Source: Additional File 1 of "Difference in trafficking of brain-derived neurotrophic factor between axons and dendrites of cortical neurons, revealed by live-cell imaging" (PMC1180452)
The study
The authors inject plasmid DNA into the nucleus of cultured mouse visual cortex neurons (from newborn C57BL/6 mice, 14–24 days in culture on a glial feeder layer) so that they make brain-derived neurotrophic factor (BDNF) tagged with GFP, and film the tagged protein in axons and dendrites. Pyramidal-like cells were chosen for injection.

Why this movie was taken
It is the example time-lapse of BDNF-GFP in one living neuron, with its axon and dendrites in view. Grey levels show GFP fluorescence; small bright spots (puncta) in the neurites are taken as vesicles containing BDNF-GFP. Single panel, widefield epifluorescence, 40x oil objective, cooled CCD camera, about 30 °C. Recordings were usually made about 24 h after injection, with an image about every 5 s; the printed clock runs from 0 to 13 min. Scale bar 50 µm. Arrows were added by the authors: one, present from the start, marks an example in a dendrite; another, appearing at about 6 min, marks an example in an axon.

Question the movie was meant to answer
Do BDNF-GFP puncta move in the axon and dendrites of a living neuron, and if so in what way, in which direction and how fast in each?

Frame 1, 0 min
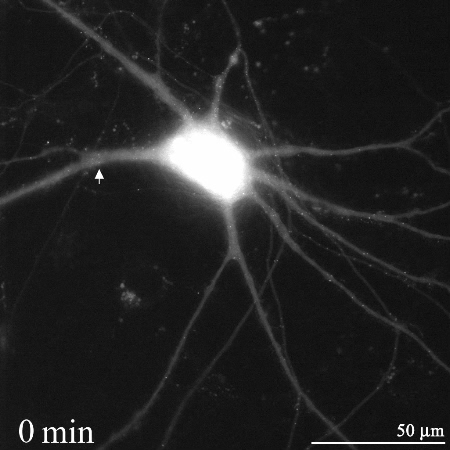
This pyramidal-like cortical neuron is making BDNF-GFP from the injected plasmid and has already distributed it through its processes. BDNF is a secreted protein: it is synthesised as a precursor in the endoplasmic reticulum, sorted in the Golgi and packed into vesicles, which kinesin and dynein can carry along microtubules. In other work, axonal microtubules point mostly plus-end outward, whereas those in proximal dendrites have mixed polarity, so the same cargo may travel differently in the two compartments. The film tests this by following single vesicles in both.

At the start, the soma holds by far the most BDNF-GFP, as expected of the site of synthesis, although saturation hides its ER and Golgi. Thick, tapering dendrites radiate from it and branch, carrying a smooth signal that probably reflects tagged protein in the ER plus unresolved vesicles. Over this lie small, sparse puncta, the putative vesicles, including some in the dendrites nearest the soma. The authors' arrow marks a dendrite close to its first branch point. Much thinner processes of even calibre, some beaded with puncta, cross between the dendrites; the axon is probably among them, but one frame cannot identify it. Bright clusters lying off the neurites may be debris or autofluorescent material from the glial layer. Whether any punctum moves is still unknown.

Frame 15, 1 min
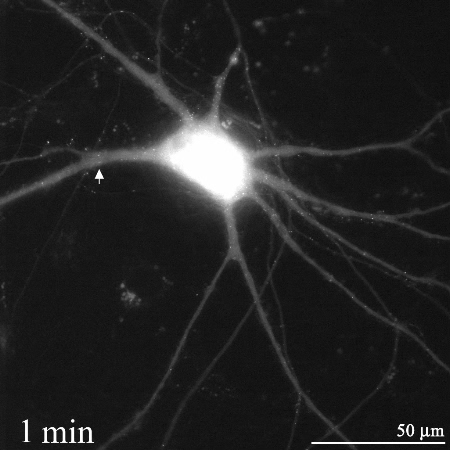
The neuron is already moving some of its BDNF-GFP vesicles over this minute, slowly and for short distances. In the side branch of the arrowed dendrite, a bright punctum creeps about 4 µm toward the soma, near 0.05 µm/s, and in one fork of the descending dendrite another moves about 3 µm, also toward the soma. In the thin, even process that crosses the lower dendrites, a punctum travels about 10 µm away from the soma, near 0.12 µm/s. Such steady progress in one direction is unlike diffusion and probably reflects motors on microtubules. Other puncta stay parked, including the arrowed one, the bright one beside the thin side branch beyond the arrow and the one near the side branch of the upper dendrite. The punctum in the fine process below the soma holds still for most of the minute and starts to move outward only at the end.

One edge of the soma drops below saturation. The off-neurite clusters blur at the same time and the dendrites do not dim, so a slow focus drift is likelier than bleaching or vesicle export.

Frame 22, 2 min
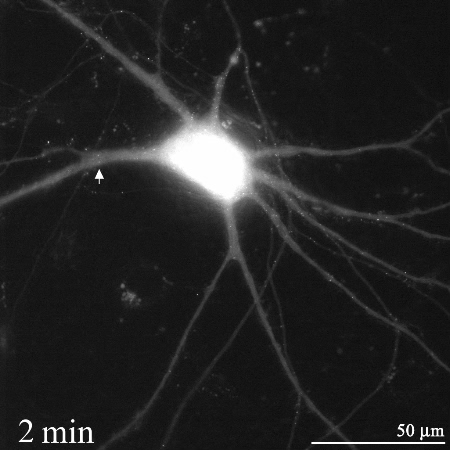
The neuron now sends a clearly traceable BDNF-GFP vesicle along the fine process below the soma. The punctum that was parked there advances about 4 µm away from the soma in some 40 s, averaging 0.1 µm/s, with one short halt on the way. This stop-and-go progress is how motor-driven cargo often behaves in other neurons. The origin of this process cannot be traced, so "away from the soma" is not yet anterograde.

Two other compartments move cargo as well. In the far part of the arrowed dendrite, a punctum steps about 3 µm away from the soma in roughly 20 s, the opposite direction to the slow run seen in its side branch; dendritic transport may therefore run both ways. In the thin, even process that leaves the tip of the short upper dendrite, a bright punctum creeps 2 to 3 µm away from that tip.

The arrowed punctum and the one beside the thin side branch beyond the arrow stay fixed, so they are probably paused or tethered vesicles, or in the second case may lie outside the neurite.

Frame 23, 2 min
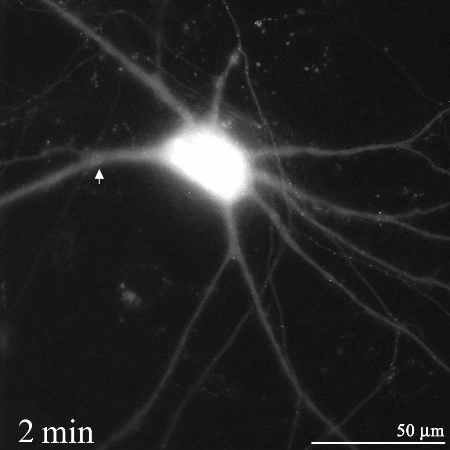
The neuron can be followed for only one image step here, about 6 s, and the plane of focus changes within it, so different parts of the culture are sampled. Thin neurites near the arrowed dendrite blur, while the clusters beyond the upper dendrites sharpen and the soma's glow spreads. None of this is good evidence of BDNF-GFP release or export.

The vesicle in the fine process below the soma blurs too, but it can still be made out about 1.5 µm farther from the cell. Its run therefore seems to continue through the focus change, at roughly 0.25 µm/s for this one step.

The better focus shows the thin, even process running from the tip of the short upper dendrite down past the soma, carrying a row of small puncta. Several vesicles therefore probably share this neurite. Its calibre and traffic make it an axon candidate, and it seems continuous with the dendrite tip, although a second thin process also continues from there.

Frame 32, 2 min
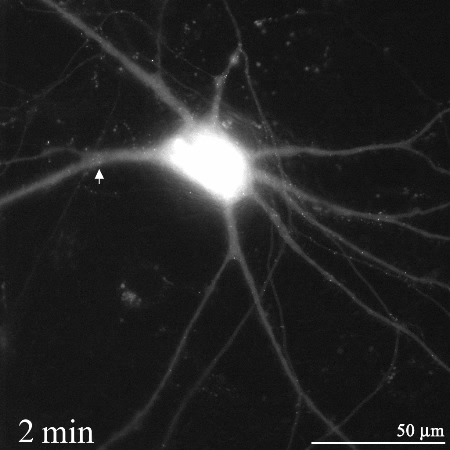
The axon candidate now carries a bright BDNF-GFP vesicle over a clear run. The punctum that had been creeping away from the tip of the short upper dendrite speeds up and covers about 11 µm in some 50 s, near 0.2 µm/s, toward the point where the process passes the soma. It does not turn back, which fits a microtubule motor. If this process is an axon arising from that dendrite, the run is anterograde and probably kinesin-driven. Farther along the same process, past the lower dendrites, another punctum creeps 1 to 2 µm the same way.

The vesicle in the fine process below the soma continues outward by about 2 µm and then slows. Late in the interval, a punctum in the short upper dendrite starts to move toward the dendrite's tip.

The focus is partly drifting back: the punctum beside the thin side branch beyond the arrow sharpens while the off-neurite clusters soften. A notch opens in the soma's saturated edge, as it did earlier. A store that dims and refills this quickly is poor evidence of bleaching or export.

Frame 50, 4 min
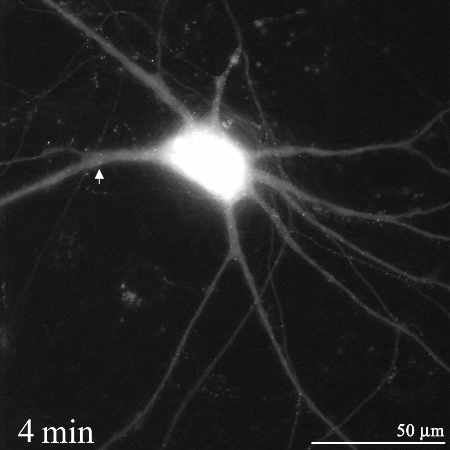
The neuron's dendrites carry most of the visible BDNF-GFP movement in this interval, slowly and in both directions. In the short upper dendrite, a vesicle creeps about 6 µm from its broad base toward the swelling near the tip. In one fork of the descending dendrite, another covers about 6 µm in the opposite sense, toward the soma. Both average near 0.06 µm/s, about a quarter of the axon candidate's recent run. Mixed microtubule polarity, known from dendrites in other work, would let a single motor type carry cargo either way; opposing motors would do the same.

The vesicle in the fine process below the soma rests, then moves another 4 µm outward in the second half. It has left its earlier place near the cell rather than faded.

In the axon candidate, the puncta are mostly paused or creep 1 to 2 µm, all away from the soma. The arrowed punctum and the spot near the upper dendrite's side branch hold their places. The notch in the soma's saturated edge fills in again, which reports neither synthesis nor export.

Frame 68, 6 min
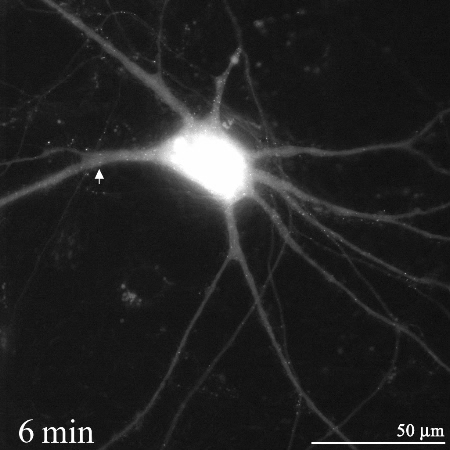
The axon candidate moves a BDNF-GFP vesicle about 10 µm farther from the soma, along the stretch between the lower dendrites and the descending dendrite. It creeps for the first two-thirds of the interval and then runs at about 0.2 µm/s. In the short upper dendrite, the vesicle that had reached the swelling seems to emerge beyond it, close to the tip where the axon candidate begins.

The arrowed dendrite also moves cargo, although its arrowed punctum stays put. A punctum in its far part shifts nearly 4 µm toward the soma at about 0.07 µm/s, the reverse of the earlier outward step there, and another nears the branch point from the far side. A vesicle in one fork of the descending dendrite also sets off toward the soma. Dendritic transport is thus bidirectional here, in short, slow runs.

Puncta at the dendrite bases and along the soma margin become clearer. Newly exported vesicles would look like this, but the off-neurite clusters blur as well, so focus drift is the likelier cause. The vesicle in the fine process below the soma is now parked.

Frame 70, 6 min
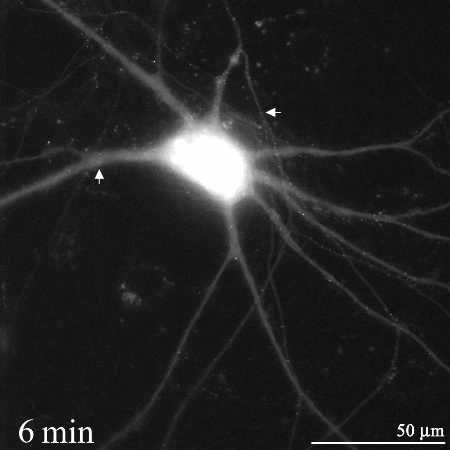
The neuron's thin, even process past the soma is now marked by the authors' axon arrow, which points to a faint BDNF-GFP punctum on it. They therefore take the axon candidate to be the axon. It leaves the tip of the short upper dendrite, from which a second thin process also continues, so it is probably an axon carried by a dendrite. In mouse cortex, 10 to 22% of labelled layer V pyramidal cells have their axon on a dendrite [PMC9159751].

The interval is only about 12 s, yet the axon shows motion. Beyond the descending dendrite, a punctum advances about 3 µm away from the soma between two images, roughly 0.5 µm/s, faster than anything seen so far in the dendrites. This is one step, so the speed is approximate.

Many puncta in the short upper dendrite and the dendrite bases fade together while the off-neurite clusters sharpen, which points to a focus shift rather than departing or released vesicles.

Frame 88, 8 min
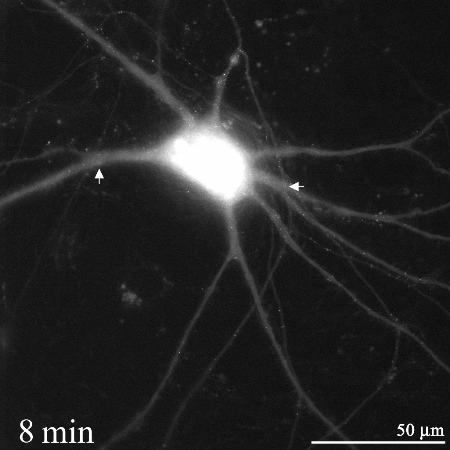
The axon carries the arrowed BDNF-GFP vesicle past the soma in a single sustained direction. It advances about 30 µm from near the soma's upper side down to the crossing with the lower dendrites, and a faint spot can be seen at the arrow tip in places. Other puncta share the track, so I rely partly on the arrow for the vesicle's identity. The run takes roughly 1.7 min, averaging about 0.3 µm/s; it is slower near the dendrite crossings and never reverses.

A second vesicle, independent of the arrow, emerges beyond the descending dendrite late in the interval and moves the same way at 0.25 to 0.3 µm/s. The direction is thus a property of the axon rather than of one vesicle. Such persistence argues against diffusion and fits a microtubule motor, probably kinesin if the axon arises from the short upper dendrite.

The dendrites behave differently. A punctum in the far part of the arrowed dendrite turns back and moves about 4 µm away from the soma, and one in a fork of the descending dendrite runs toward the soma, turns and comes back out, all near or below 0.1 µm/s.

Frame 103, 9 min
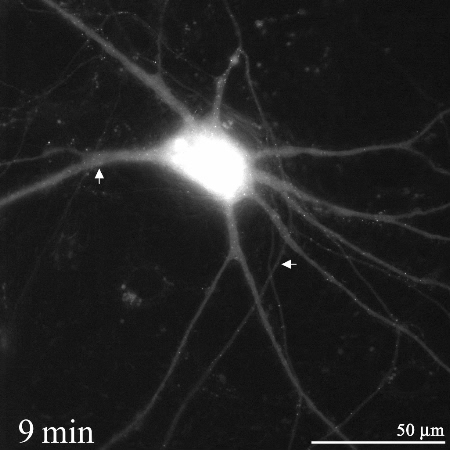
The axon keeps moving the arrowed BDNF-GFP vesicle the same way, and transport quickens once it clears the dendrite crossings. Following the authors' arrow, it covers about another 30 µm, to where the axon bends below the lower dendrites. The first third is slow, roughly 0.25 µm/s, and the rest is nearer 0.4 µm/s, with no reversal. The punctum is too faint among its neighbours for me to confirm each step. The second vesicle ahead of it, which is distinct, stops on open axon for about a minute and then resumes outward, so halts do not require a dendrite crossing.

Near the axon's start, a faint punctum at the tip of the short upper dendrite moves about 6 µm around the bend into the axon. This supports an axon that arises from that dendrite, and so anterograde transport, although the crossing is dim.

The dendrites move vesicles more slowly. One in the short upper dendrite creeps about 6 µm toward its tip, and one in the thick upper dendrite moves 5 to 6 µm away from the soma, both near 0.07 µm/s. The arrowed punctum stays put.

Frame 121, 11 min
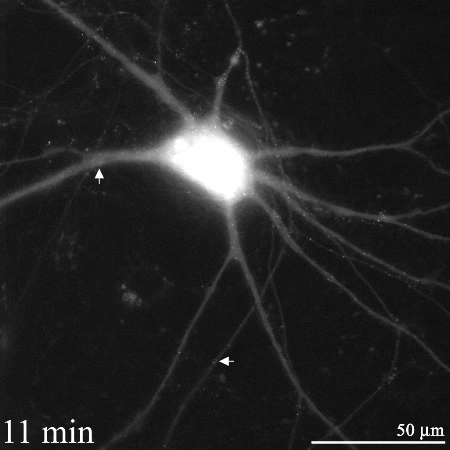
The axon keeps carrying the arrowed BDNF-GFP vesicle outward, now well clear of the soma and past the descending dendrite. Following the authors' arrow, it covers about 45 µm in roughly 1.7 min, averaging near 0.4 µm/s without reversing. It begins near 0.5 µm/s, slows to under 0.2 µm/s where the axon crosses the descending dendrite, then speeds up to about 0.6 µm/s. Beyond the crossing, a small punctum is visible at the arrow tip, which supports the tracking. Two other vesicles on this stretch also move outward by 4 to 6 µm each.

About 100 µm in one direction fits a processive microtubule motor, probably kinesin. A local obstacle or motor pause could explain the slowing at the crossing, but dendrite signal also hides the vesicle there.

The dendrites again move cargo both ways. In the short upper dendrite a vesicle runs about 6 µm back toward the soma, near 0.12 µm/s. In the arrowed dendrite one steps about 2 µm toward the soma past the branch point, while another farther out creeps away from it. The arrowed punctum itself is fixed.

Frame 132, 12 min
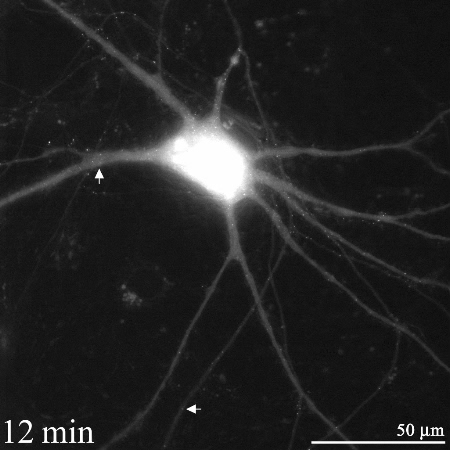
The axon carries the arrowed BDNF-GFP vesicle still farther from the soma, then slows it and lets it pause. Following the authors' arrow, it covers about 22 µm in roughly 1 min. The first 15 µm go quickly, near 0.7 µm/s; the speed then drops to about 0.2 µm/s, and the arrow is stationary at the end. A small punctum sits at the arrow tip during the slow phase and the pause, so the halt belongs to the vesicle.

This slowdown comes on an open stretch of axon, so dendrite crossings are not needed to explain the earlier ones. Motors detaching or briefly stalling, or a local change in the microtubule track, would also fit. A vesicle behind it that had stopped on the axon starts outward again, creeping about 3 µm. About 125 µm without a reversal, averaging near 0.4 µm/s, still fits processive, probably kinesin-driven transport.

In the far part of the arrowed dendrite, a punctum creeps 3 to 4 µm away from the soma, near 0.06 µm/s. The arrowed punctum and the spot beside the thin branch beyond it stay in place.

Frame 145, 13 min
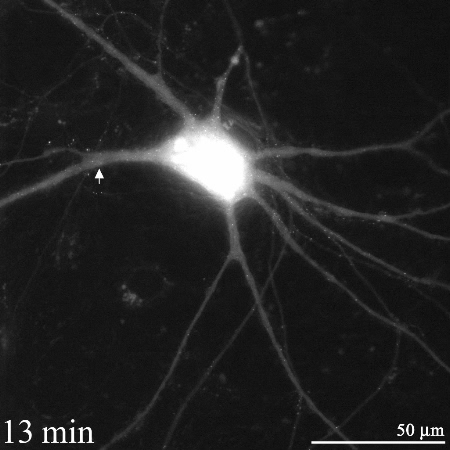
The axon resumes carrying the arrowed BDNF-GFP vesicle outward, so the pause was brief, and the vesicle then leaves the field. Following the authors' arrow, it covers about 16 µm in roughly a minute, as short runs of up to about 0.6 µm/s separated by two halts of 10 to 15 s. A small punctum can be seen at the arrow tip for most of this. The arrow vanishes at the field edge, which is no evidence of release. A vesicle behind it moves another 7 µm or so outward at about 0.1 µm/s.

About 140 µm without a visible reversal, averaging 0.3 to 0.4 µm/s with halts, fits a microtubule motor that repeatedly stalls or detaches and re-engages. Kinesin is probable, because the axon seems to arise from the short upper dendrite, although no motor was tested.

The arrowed dendrite's marked punctum has not moved throughout, so it is a paused or tethered vesicle. Nearer the soma, another punctum in the same dendrite shifts about 3 µm outward, near 0.06 µm/s. Dendritic vesicles thus move in short, slow runs between long rests.

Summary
This cortical neuron makes BDNF-GFP from the injected plasmid. The saturated soma holds most of it, and the dendrites carry a smooth signal, probably ER plus unresolved vesicles, with sparse puncta taken as vesicles. Many puncta rest, and the focus shifts twice (about 2 and 6.5 min), but vesicles move from the first minute on. In the axon, every sustained run I could trace goes outward. The authors' second arrow follows one vesicle from about 6 min for about 140 µm, averaging 0.3–0.4 µm/s, with phases from nearly stopped to about 0.7 µm/s. Others run at 0.1–0.5 µm/s between halts. In the dendrites, vesicles move toward and away from the soma in runs of about 3–8 µm, mostly at 0.04–0.12 µm/s, and some reverse; the arrowed dendritic punctum never moves. A vesicle in a fine process below the soma also moves outward about 13 µm in the first 5 min. This fits motors on microtubules, probably kinesin in the axon, although no motor was tested. The soma's changing edge is not evidence of synthesis, export or release.

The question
Yes, BDNF-GFP puncta move in both compartments, and differently. In the axon, several vesicles move in one direction, away from the tip of the short upper dendrite: one covers 11 µm at about 0.2 µm/s (2–3 min), another about 16 µm at 0.25–0.3 µm/s beyond the descending dendrite (8–9 min), and the arrowed one about 140 µm (6–13 min). The arrowed vesicle is faint, so its identity rests partly on the arrow, but the others can be followed without it. The direction is anterograde if, as seems likely, the axon arises from that dendrite.

In the dendrites, movement is slower, shorter and bidirectional. One vesicle in the thick upper dendrite moves several micrometres toward the soma and later back out (1–11 min), and others in the arrowed, descending and short upper dendrites turn too or move in opposite directions. Many simply rest. These are single examples from one cell.

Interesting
1. The axon continues from the tip of the short upper dendrite, where another thin process also leaves. Vesicles in that dendrite move mostly toward the tip, and a faint one seems to round the bend into the axon (6–10 min). It is probably a dendrite-derived axon, as in 10–22% of labelled mouse layer V pyramidal cells [PMC9159751]. My confidence is moderate. Ankyrin-G staining and a fill of the injected cell would decide it.

2. Two axonal vesicles stop at the same place on open axon, beyond the descending dendrite, about two minutes apart (8.6–9.6 and 11–12 min), while the arrowed vesicle passes it without stopping. A synapse or a break in the microtubule track could capture cargo there, or the match could be chance. My confidence is low to moderate. Longer kymographs with synapse and microtubule markers would test it.

3. Off-neurite puncta border an oval dark area below the soma (clearest at 6–13 min), resembling granules around a glial nucleus. They could be autofluorescent lysosomes or, less likely, BDNF-GFP taken up after release. My confidence is low. Uninjected cultures, spectral imaging, and GFAP and LAMP1 staining would separate these.

